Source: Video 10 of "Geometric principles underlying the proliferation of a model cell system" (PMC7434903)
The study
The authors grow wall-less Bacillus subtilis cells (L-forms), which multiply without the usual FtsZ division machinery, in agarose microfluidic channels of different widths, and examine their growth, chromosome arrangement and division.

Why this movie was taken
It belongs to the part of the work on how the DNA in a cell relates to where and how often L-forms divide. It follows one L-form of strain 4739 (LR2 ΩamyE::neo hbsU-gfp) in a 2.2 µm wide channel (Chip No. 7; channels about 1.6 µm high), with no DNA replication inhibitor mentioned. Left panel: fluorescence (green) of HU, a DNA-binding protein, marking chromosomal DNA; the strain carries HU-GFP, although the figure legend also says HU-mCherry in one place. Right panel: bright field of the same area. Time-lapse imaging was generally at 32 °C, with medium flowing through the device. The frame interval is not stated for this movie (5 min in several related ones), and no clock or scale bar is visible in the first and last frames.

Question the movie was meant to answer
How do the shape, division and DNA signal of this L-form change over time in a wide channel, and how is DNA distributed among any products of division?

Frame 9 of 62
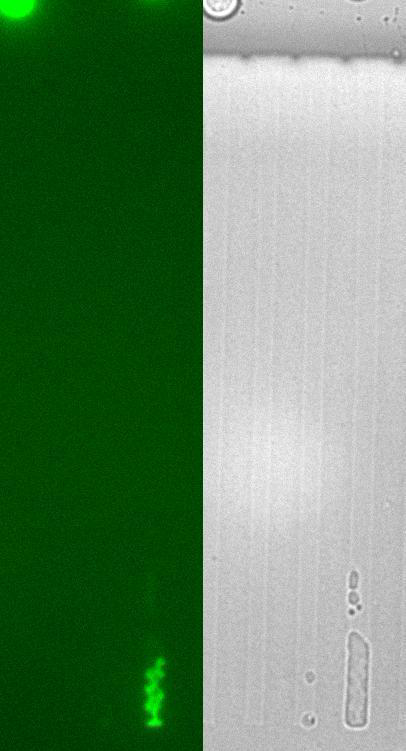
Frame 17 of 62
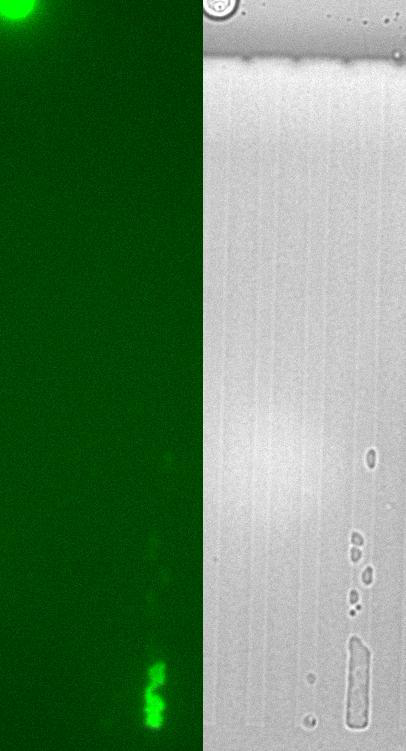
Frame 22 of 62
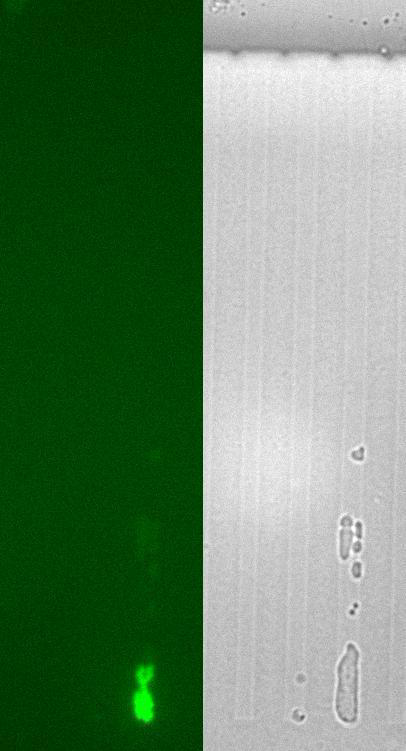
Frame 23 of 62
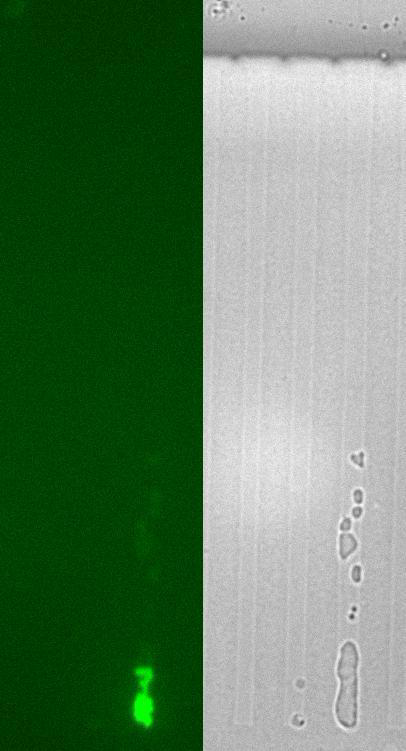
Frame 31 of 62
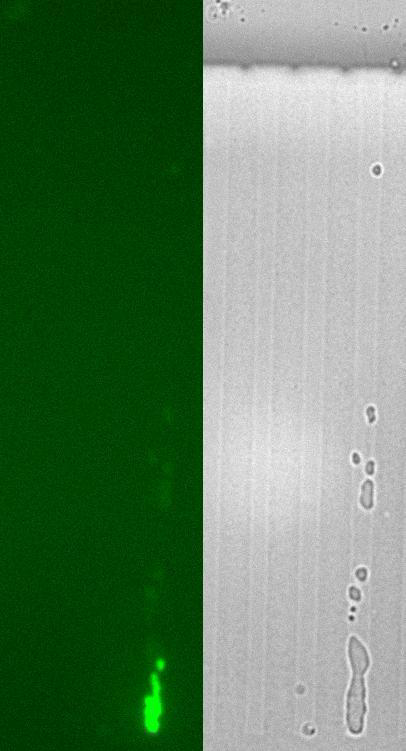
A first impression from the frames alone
One parent repeatedly sheds DNA-poor products from one end and keeps all visible chromosomes. Seen: new bodies keep appearing just ahead of the mouth-facing end, many of them matched to loss of that tip, while the inner end never visibly releases anything. Every product that can be examined carries only faint HU haze. Established: FtsZ-independent L-form division is driven by surplus membrane and is thought to be largely indifferent to chromosomes. Inference: random pinching should sometimes hit the DNA-rich base, so the series looks like asymmetric, minicell-like budding. The polarity may be set by DNA position, by the dead end, or by nutrient or flow direction. It is unexplained and differs from the DNA-filled products reported for narrower channels.

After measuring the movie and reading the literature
L-form sheds DNA-free blebs from its free end
One wall-less bacterium in a dead-end channel repeatedly pinches small pieces with no detectable DNA from its outward-facing tip and keeps its visible DNA, as the paper already reports and explains by a suspected chromosome fault and by DNA blocking division.

No test of cause is possible here: there is no DNA stain, replication assay, open-ended channel or reversed flow. What follows is one cell in one movie.

A wall-less Bacillus subtilis cell at the blind end of a channel releases small bodies from its mouth-facing tip. Of ten sharp losses of parent area before frame 57, eight coincide with a new body ahead of the tip, and the final release is seen directly as the neck pinches off in frames 57-59. All nine are at the tip and none at the base. The base is not inert: a knob forms there around frames 33-37 and retracts. The first body, at frame 6, is not matched by an area loss.

The bodies have no detectable chromosome. In 266 measurements the mean HU signal never exceeds 13 grey levels, against about 90 in the parent, and it matches the parent's own DNA-free tip at 11.

The DNA already touches the blind end in frame 1, leaving the clear cap at the mouth end; this holds in 60 of 62 frames. So the pieces come from the only DNA-free region. Three of three inhibitor-treated movies shed DNA-free pieces and zero of two uninhibited wide-channel movies do in the frames viewed. This agrees with the paper, which shows this movie as Fig. 5c, describes the blebs and argues that nucleoids block division. The first reader's expectation that pinching should also hit the DNA-rich base is what the paper argues against.

Several results limit the account. A cell in Movie 7 carries a DNA-free tip for many frames without shedding it alone. Two large losses coincide with image jumps, p=0.04. HU signal rises about 1.6-1.9-fold over the 175 minutes in which the text reports no significant change; it then plateaus, while Movie 3 rises about ten-fold. HU is a protein and the signal clips, so this does not settle whether replication failed.

Which end sheds is not discussed as far as I found. In Movie 12 six of six releases are at the outer end although the inner cap was longer before three of them; in the other three the outer cap was longer. Fig. 6 agrees weakly, with debris at the silent pole, and Supplementary Fig. 5b is explained by cap length alone. This is a lead. The reported observation is confirmed and already published.

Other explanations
1. Free/growing end sets polarity apart from DNA: confounded in this movie; 6 of 6 releases in Movie 12 at the outer end. About 35% as a contributor. 
2. Flow or mechanical disturbance: the f22 and f59 losses coincide with image jumps (p=0.04), others do not. About 15% as a contributor, under 5% as sole cause. 
3. Bodies from elsewhere: one direct pinch and 8 of 10 area losses with new bodies argue against it; the f6 body is not matched by area loss and bodies reshuffle. Under 5% for the series. 
4. Products hold undetected DNA: product HU equals the DNA-free tip; a small HU-poor fragment is not excluded without a stain. About 5%. 
5. General decline of the parent: it stops enlarging after f21 and shrinks. Could be cause or consequence; untested.

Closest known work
PMC7434903 (opened; source): same movie, same observation and same DNA-free explanation. Left as new: only the side-of-release question, as an unproved lead. 
PMC5123018 (opened, passages): nearest outside paper; Listeria L-forms make external vesicles by pearling, and progeny viability is partial. Differs: other species, unconfined, no series of DNA-free products from one tracked DNA-retaining parent in the passages read. 
PMC4244569 (word search gave no match; abstract read): membrane blebbing and tubulation driven by membrane synthesis. 
PMC4510147 (abstract only, not opened): surface-to-volume driven proliferation.

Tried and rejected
Stage jumps as the sole cause: not supported. Early product growth: one tracked body goes from 341 to 216 px over f13-24, so no growth, n=1. Gain change: background and product levels steady. Base-side release: no body found below the parent; one hit was a mask failure. Width alone: 0 of 2 uninhibited 1.8-2.0 µm movies shed DNA-free pieces in frames viewed, though none is 2.2 µm. Withdrawn: the f59 area loss as a number, since the parent mask failed there.

